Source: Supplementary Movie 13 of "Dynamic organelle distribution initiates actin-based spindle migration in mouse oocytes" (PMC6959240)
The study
The authors study how the first meiotic (MI) spindle is positioned in maturing mouse oocytes, and test what the actin nucleator formin-2, actin filaments and nearby organelles, including mitochondria, do in it. They combine live imaging, perturbations and a mathematical model.

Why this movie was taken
It belongs to a set comparing a control with oocytes whose mitochondrial fission, fusion or transport was altered. From the order of the figure panels and movies this is most likely the control siRNA-injected oocyte, the comparison for Drp1 siRNA; the file's caption does not state the condition. Green: mitochondria. Magenta: chromosomes. The spindle itself is not labelled. Single panel, one live oocyte, confocal time-lapse. A white circle is drawn on the frames; its meaning is not stated. The printed clock runs from 00:00 to 02:00 over 61 frames, read here as hours:minutes, about 2 min per frame. No scale bar.

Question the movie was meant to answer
How, if at all, do the positions of the chromosomes and the distribution of mitochondria change over time in this oocyte?

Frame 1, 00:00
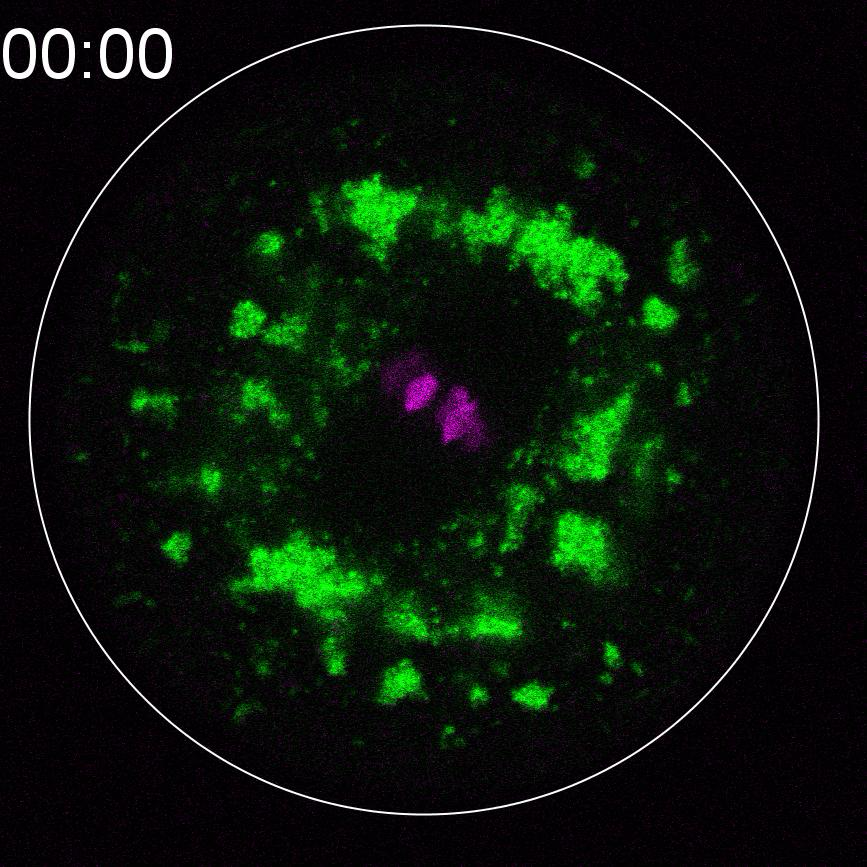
This is a mouse oocyte in meiosis I, most likely the control for Drp1 depletion. Mouse oocytes have no centrioles, so microtubules nucleated around the chromosomes and from acentriolar organizing centres build a spindle, usually near the cell centre. The oocyte must then bring it to the cortex, so that division yields a small polar body and a large egg that keeps most of the stored cytoplasm. From other work, this migration depends mainly on cytoplasmic actin nucleated by formin-2. Mitochondria gather around the spindle, where they could supply ATP but might also transmit or oppose actin forces. The movie can test whether chromosomes and mitochondria move together; it cannot show actin directly.

At the start the spindle has probably formed but not migrated: the chromosomes lie within a few percent of a cell diameter of the middle, if the drawn circle approximates the oocyte outline. They sit in a short row, probably a metaphase plate seen edge-on, though two patches with fainter flanks could also mean incomplete congression. A mitochondria-poor zone extends on both sides of the row, consistent with an unlabelled spindle that excludes organelles. Mitochondria surround it as large clusters and small scattered ones, unevenly but on all sides, and become sparse toward the cortex.

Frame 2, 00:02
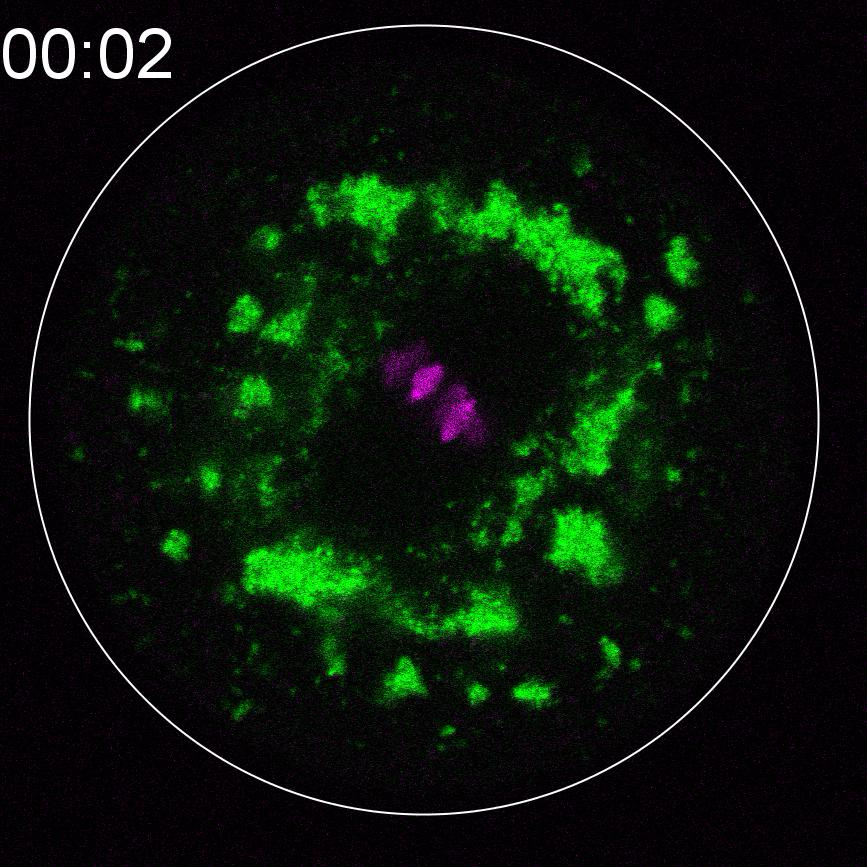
The spindle has not begun a detectable migration in these two minutes. The chromosome row stays near the cell centre with nearly the same tilt, but its patches shift together by a little under 1% of the cell diameter toward one of the mitochondria-poor zones, only partly matched by the clusters around them. A shared step this small could be slight jostling of the whole spindle, oocyte drift or a small focus change, so it is not yet evidence for migration. The brighter patches are elongated across the row, toward the mitochondria-poor zones on either side, as expected for bivalents stretched along the spindle axis. This favours the metaphase-plate reading over incomplete congression.

The large mitochondrial clusters keep their places around the spindle while their edges remodel and small clumps between them rearrange, some possibly by moving in or out of the optical plane. Mitochondria are therefore probably held in cohesive aggregates, jostled by the active cytoplasm. In mouse oocytes, actin and myosin activity drives much of such random motion. No directed flow or one-sided accumulation is visible yet.

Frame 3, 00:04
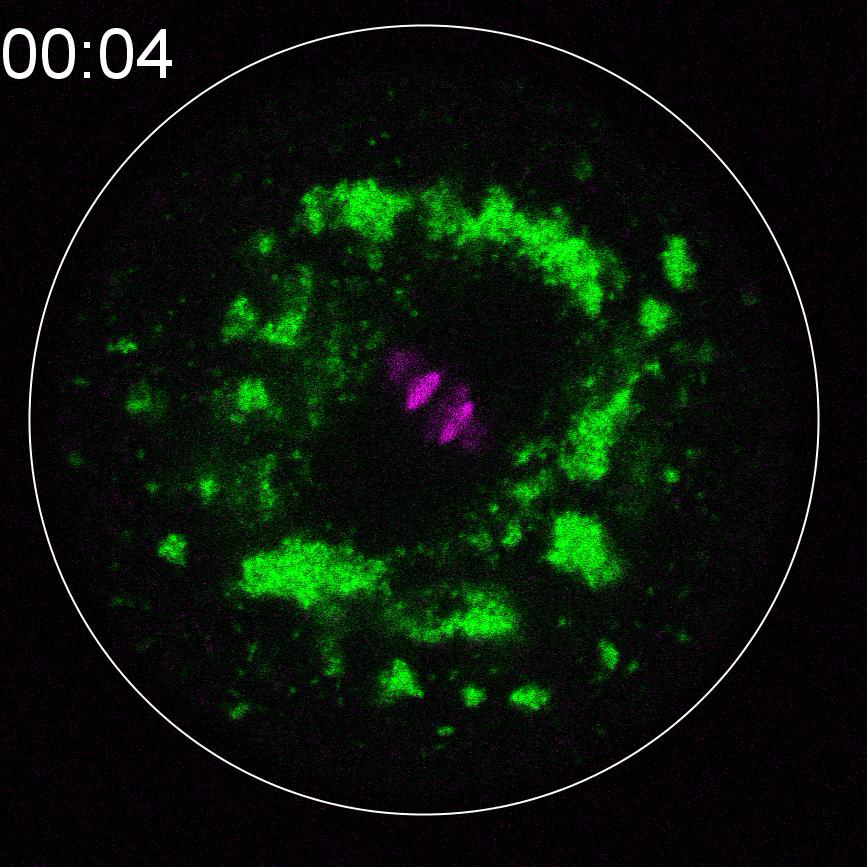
The spindle still shows no migration of its own. The chromosome row has gone back to almost where it stood at 00:00, reversing its small step at 00:02, so that step was jitter. The return covers less than 1% of the cell diameter; mitochondrial clusters on most sides, including small ones far out in the cytoplasm, shift in roughly the same direction by about half as much. Slight drift of the whole oocyte probably explains the shared part, and jostling of the spindle or a small focus change the rest, so chromosome displacement has to be judged against the surrounding cytoplasm as well as the fixed circle.

Within the row, the two brightest chromosome bodies are now slimmer, sharper and nearly parallel, with fainter neighbours probably partly out of focus. This strengthens the reading of bivalents stretched toward opposite poles, although a small focus change could sharpen them too.

Mitochondrial clusters persist on all sides and alter mainly at their margins, while the spindle region stays largely free of them. The cytoplasm is therefore still remodelling locally, without visible polarization of mitochondria.

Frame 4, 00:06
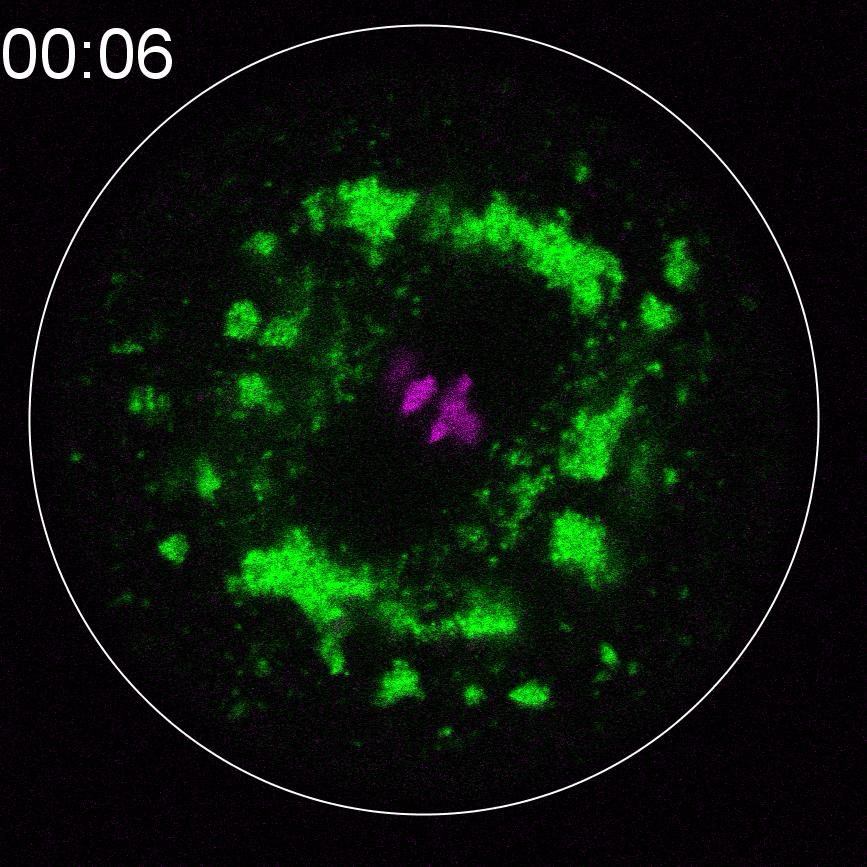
The spindle is still not migrating, but the chromosomes within it are rearranging. The row as a whole moves by less than 1% of the cell diameter, while most mitochondrial clusters around it stay in place, so this small shift looks like local jostling more than renewed drift of the whole oocyte. At one end of the row, the slim body and its faint neighbours now form a branched, cross-like shape. Probably two or more bivalents overlap here as they turn or enter the focal plane; an unusually shaped single bivalent is also possible. Nothing suggests homologues are separating, because no two sets are moving apart.

The large mitochondrial cluster beyond one side of the spindle changes from a compact bar to a lobed mass, with one bulge toward the spindle zone and a tail toward the cortex. Near one end of the chromosome row, a few clumps become a looser chain of small pieces. Mitochondrial aggregates are therefore cohesive but deformable, probably sheared by local cytoplasmic forces. Because the bulge and tail point opposite ways, this is not directed transport.

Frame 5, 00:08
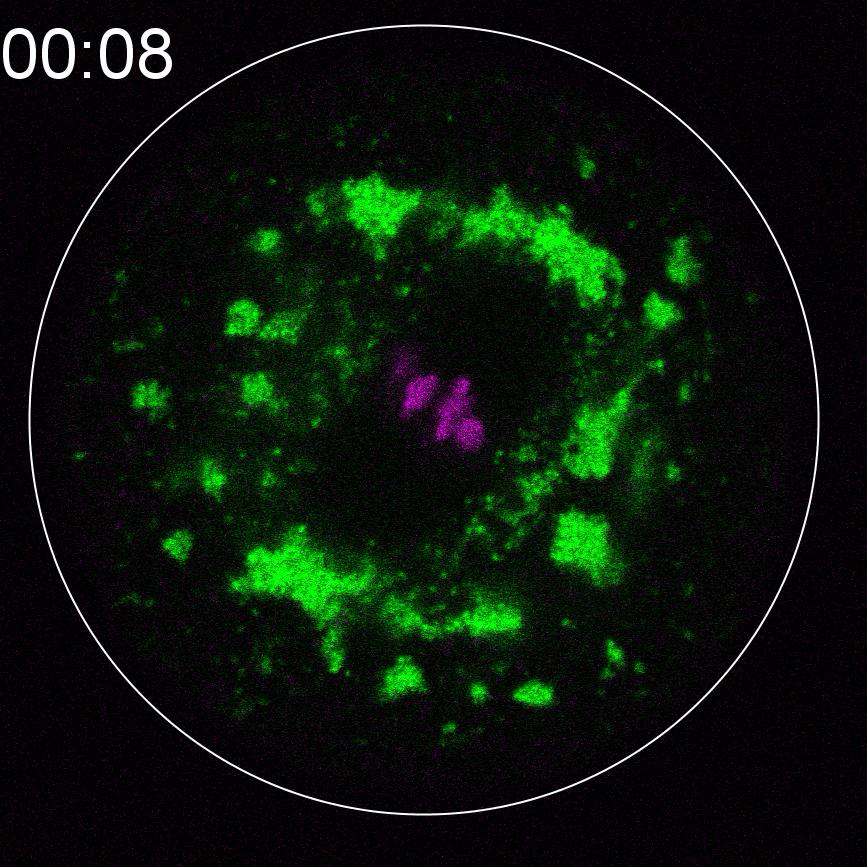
The spindle still holds its position, and its bivalents are now easier to tell apart. The cross-like shape at one end of the row has resolved into a slim body lying across the row and a rounder neighbour beside it. This supports overlapping bivalents over a single oddly shaped one. The rounder body is probably a bivalent tilted relative to the focal plane; turning or a small focus change could have exposed it. All bodies stay in one row, so there is no sign of homologue separation.

Many mitochondrial clusters, including peripheral ones on opposite sides, shift the same way by roughly 0.5% of the cell diameter, again suggesting slight drift of the whole oocyte. The chromosomes move no farther than this, so spindle migration remains undetectable. The large aggregates largely keep their shapes, while small clumps near the end of the row rearrange without closing in on the spindle. Mitochondria still surround it, with no new one-sided accumulation.

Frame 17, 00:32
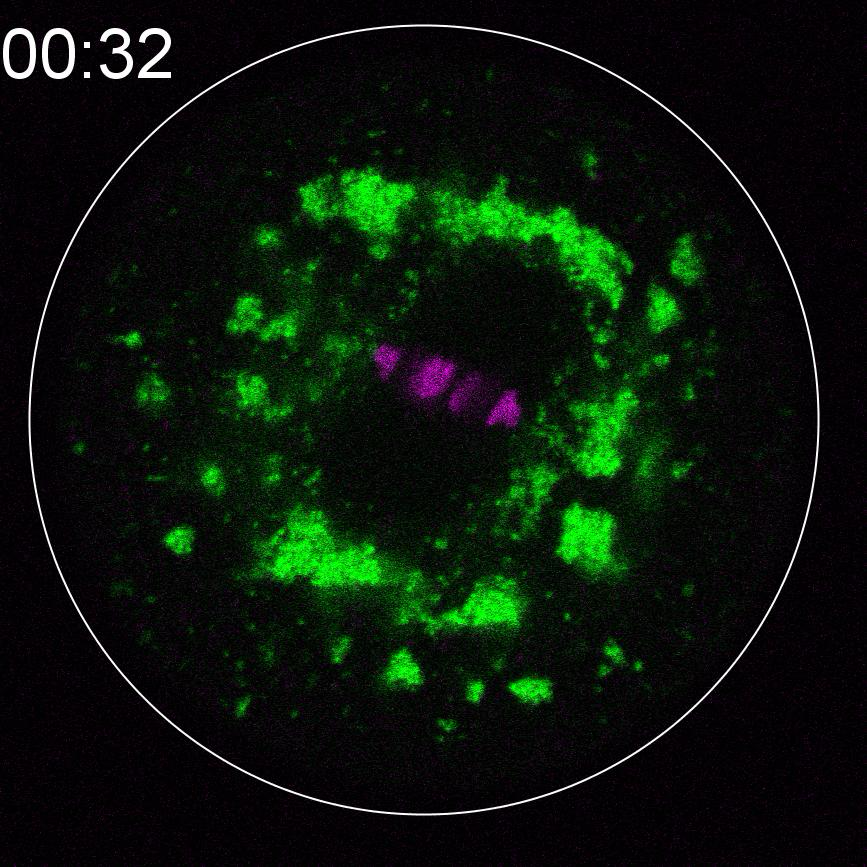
The metaphase plate is becoming better ordered, probably with some turning of the spindle, but migration is not yet clear. The row has lengthened by about a third and resolves into about four spaced bivalents, with no paired sets moving apart, so homologues are not separating. The row's tilt has changed by roughly 20°, mostly by 00:26, and persists. Because the bivalents' own long axes turn less obviously, different bivalents entering the focal plane may account for part of this.

After allowing for the slight shift shared by peripheral mitochondrial clusters, the chromosomes have moved only 1–2% of the cell diameter, roughly along the presumed spindle axis. This could be early migration, but a change in which bivalents are in focus could produce it too.

The large mitochondrial clusters persist, and the one that was lobed has lost its tail and lies slightly closer to the spindle. Mitochondria still border both mitochondria-poor zones, so local remodelling continues without clear polarization.

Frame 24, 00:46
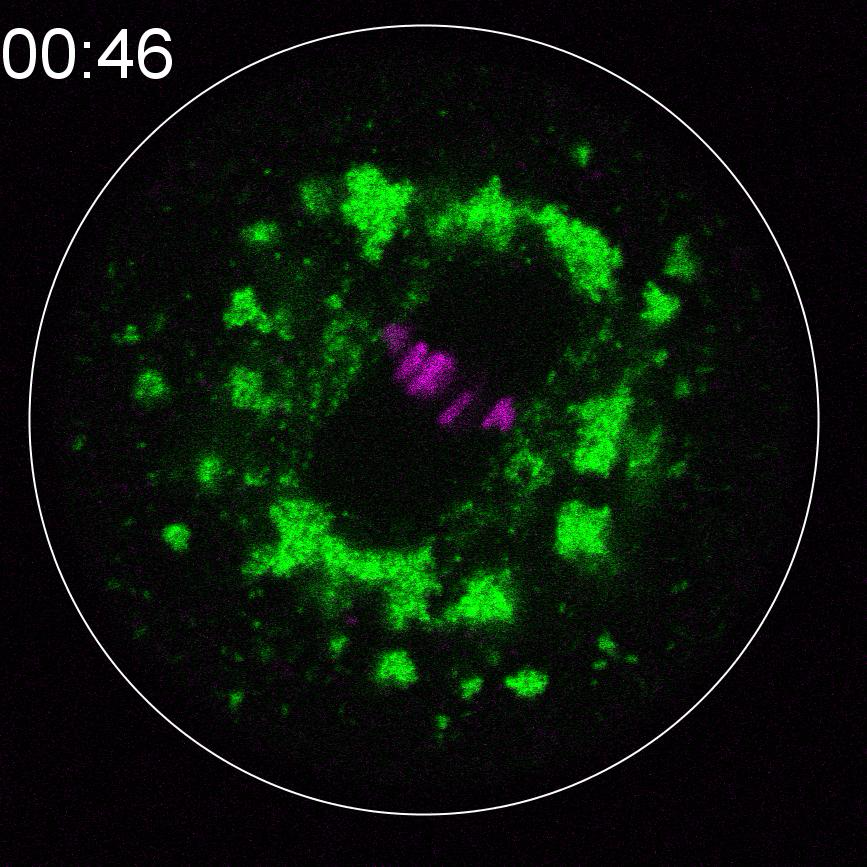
The meiosis I spindle is still near the oocyte centre, and its metaphase organization has become clearer. About five bivalents, several slim and nearly parallel, now lie across its presumed long axis, with no homologue sets moving apart. The row's tilt has swung back by 10–15°, mostly between 00:36 and 00:42, undoing much of the earlier turn. Such a reversible change suggests a rocking plate, or bivalents turning or entering focus, more than steady spindle rotation. After allowing for the slight shift shared by peripheral mitochondrial clusters, net chromosome displacement is under about 1% of the cell diameter, so the possible early migration at 00:32 has been neither extended nor lost.

Small mitochondria now line both flanks of the mitochondria-poor zone, outlining an elongated region that crosses the chromosome row, as expected if the spindle excludes these organelles. At one presumed pole, the large aggregate has extended along the spindle border toward its neighbour; at the other, the mitochondrial arc has partly separated. Mitochondria are probably being rearranged around the spindle by local cytoplasmic forces, but both poles remain bordered, without clear one-sided accumulation.

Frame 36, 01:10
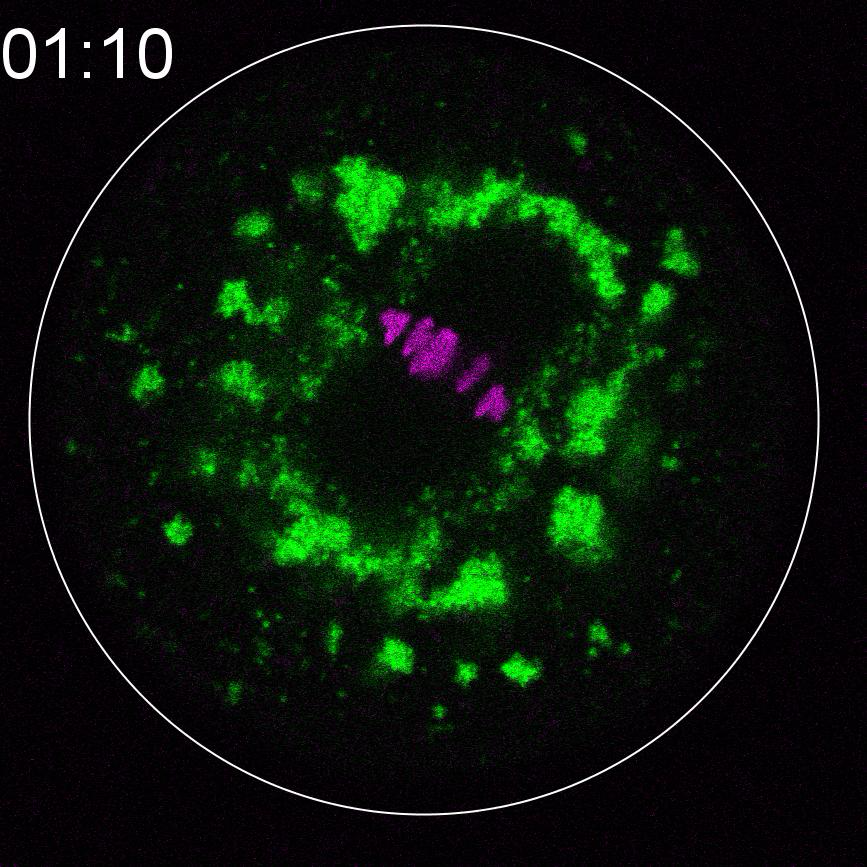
The spindle is still in metaphase, and its chromosome plate has straightened after a brief disturbance. Around 00:58 the bivalent at one end stood 3–4% of the cell diameter ahead of its place, toward one presumed pole, and by 01:02 it was back in line. The middle bivalents moved toward the same pole, by up to about 4% for the one that had lain furthest off the line. The straight plate holds from 01:02 to 01:10, as expected if opposing microtubule pulls are balancing, although bivalents entering focus could contribute. The row ends with the tilt it had at 00:46, and no homologue sets are separating.

Peripheral mitochondrial clusters share a shift of about 1% of the cell diameter, so part of the row's movement is oocyte drift. The remaining 1.5–2% lies along the spindle axis and adds to the gain made by 00:32. The mitochondrial borders at both poles have shifted the same way by about 1–1.5%, so the whole spindle region is probably creeping, not just the bivalents within it. This suggests slow early migration.

Mitochondria at the pole ahead have rejoined into a thinner, more continuous arc, while the aggregate at the other has loosened into clumps and a strand. Both poles remain bordered, consistent with local remodelling around the spindle and no clear one-sided accumulation.

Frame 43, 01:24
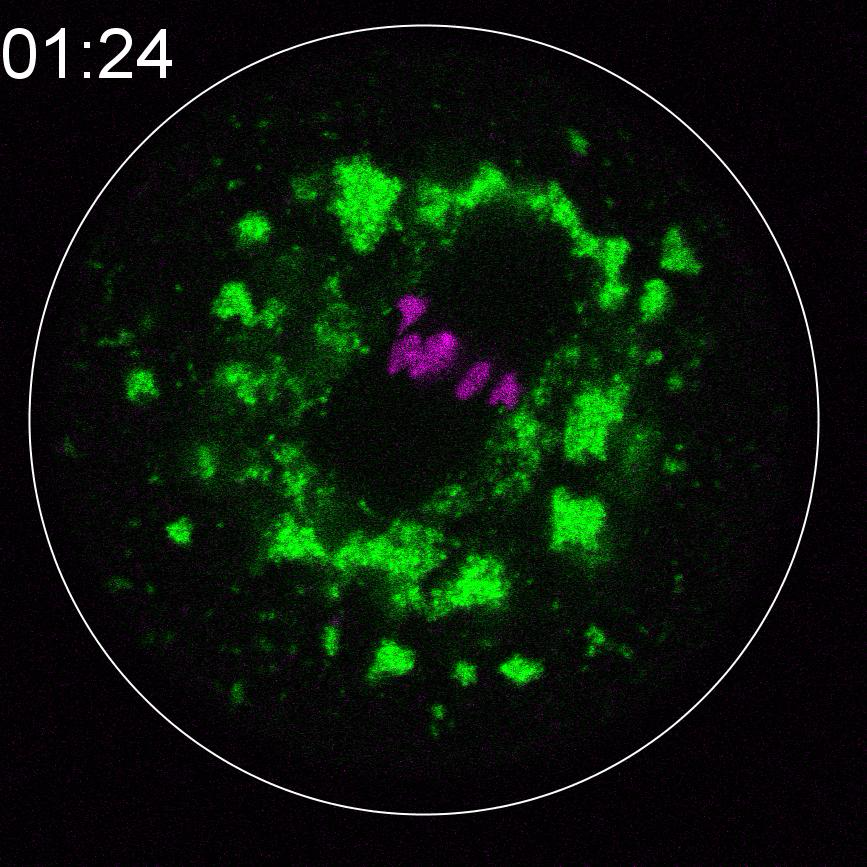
The spindle remains in metaphase, with the small advance made by 01:10 kept or slightly extended, while its bivalents shift along the spindle axis relative to one another. The two end bivalents advanced toward the leading pole by about 2–3% of the cell diameter, mostly from 01:16 on, while the middle ones moved about 1% the other way, bowing the plate. One inner bivalent slipped almost 4% toward the opposite pole by 01:16 and was nearly back by 01:24, its return coming in the last two minutes. Each is probably moved by its own kinetochore microtubules, although focus changes could contribute. No homologue sets are separating, and the straight plate noted at 01:10 was therefore temporary.

Most peripheral mitochondrial clusters barely moved and the opposing bivalent shifts largely cancel, leaving a mean chromosome displacement of about 1% or less in this interval. Since the start, though, the row has gained about 3–4% relative to the peripheral cytoplasm, always toward the same pole, which fits slow migration better than random jostling. The mitochondrial arc at that pole has become thinner and clumpier, while at the other a strand and clumps have gathered into a broader mass. Both poles stay bordered, and mitochondria in the front and rear of the oocyte are still nearly balanced, so this is local remodelling more than polarization.

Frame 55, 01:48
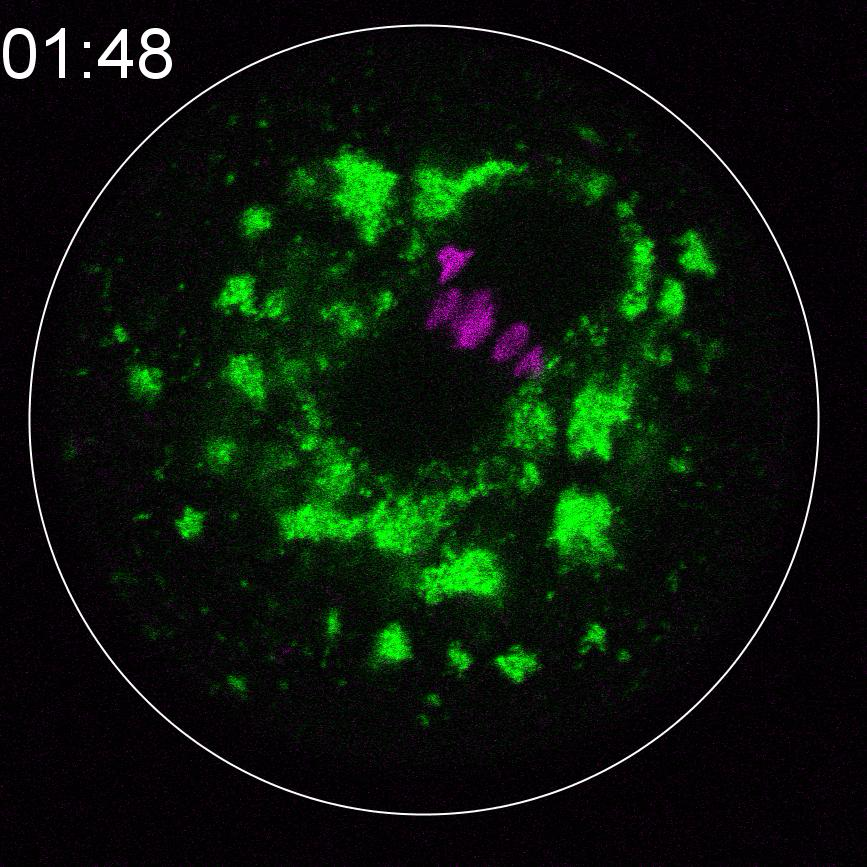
The oocyte now shows clear spindle migration. The chromosome row has advanced about 6–7% of the cell diameter within the drawn circle, along the presumed spindle axis. Peripheral mitochondrial clusters shifted only about 1%, so the row has gained some 5–6% on the surrounding cytoplasm. The pace is uneven, but the advance does not slow after 01:40. Until then the bivalent at one end led, pivoting the row by 20–25°; afterwards the other end caught up and the row turned back by about 10°. The spindle may therefore be pushed or pulled unevenly across its width, although bivalents moving within it could also tilt the row. No homologue sets are separating, so this is movement of a metaphase spindle, not anaphase. The row now lies about 15% of a diameter off-centre.

Mitochondria near the spindle reorganize with it. The mitochondria-poor zone moves with the chromosomes, its leading and trailing borders keeping nearly the same distance from the row. At the leading pole the arc has thinned and opened, and one arm has moved outward, while the trailing mass has followed. The front of the oocyte now holds only about three-quarters as much mitochondrial signal as the rear, after near parity at 01:24. Formin-2-dependent actin probably drives the movement; mitochondria may be pushed aside and dragged, or help transmit force, and the movie cannot tell which.

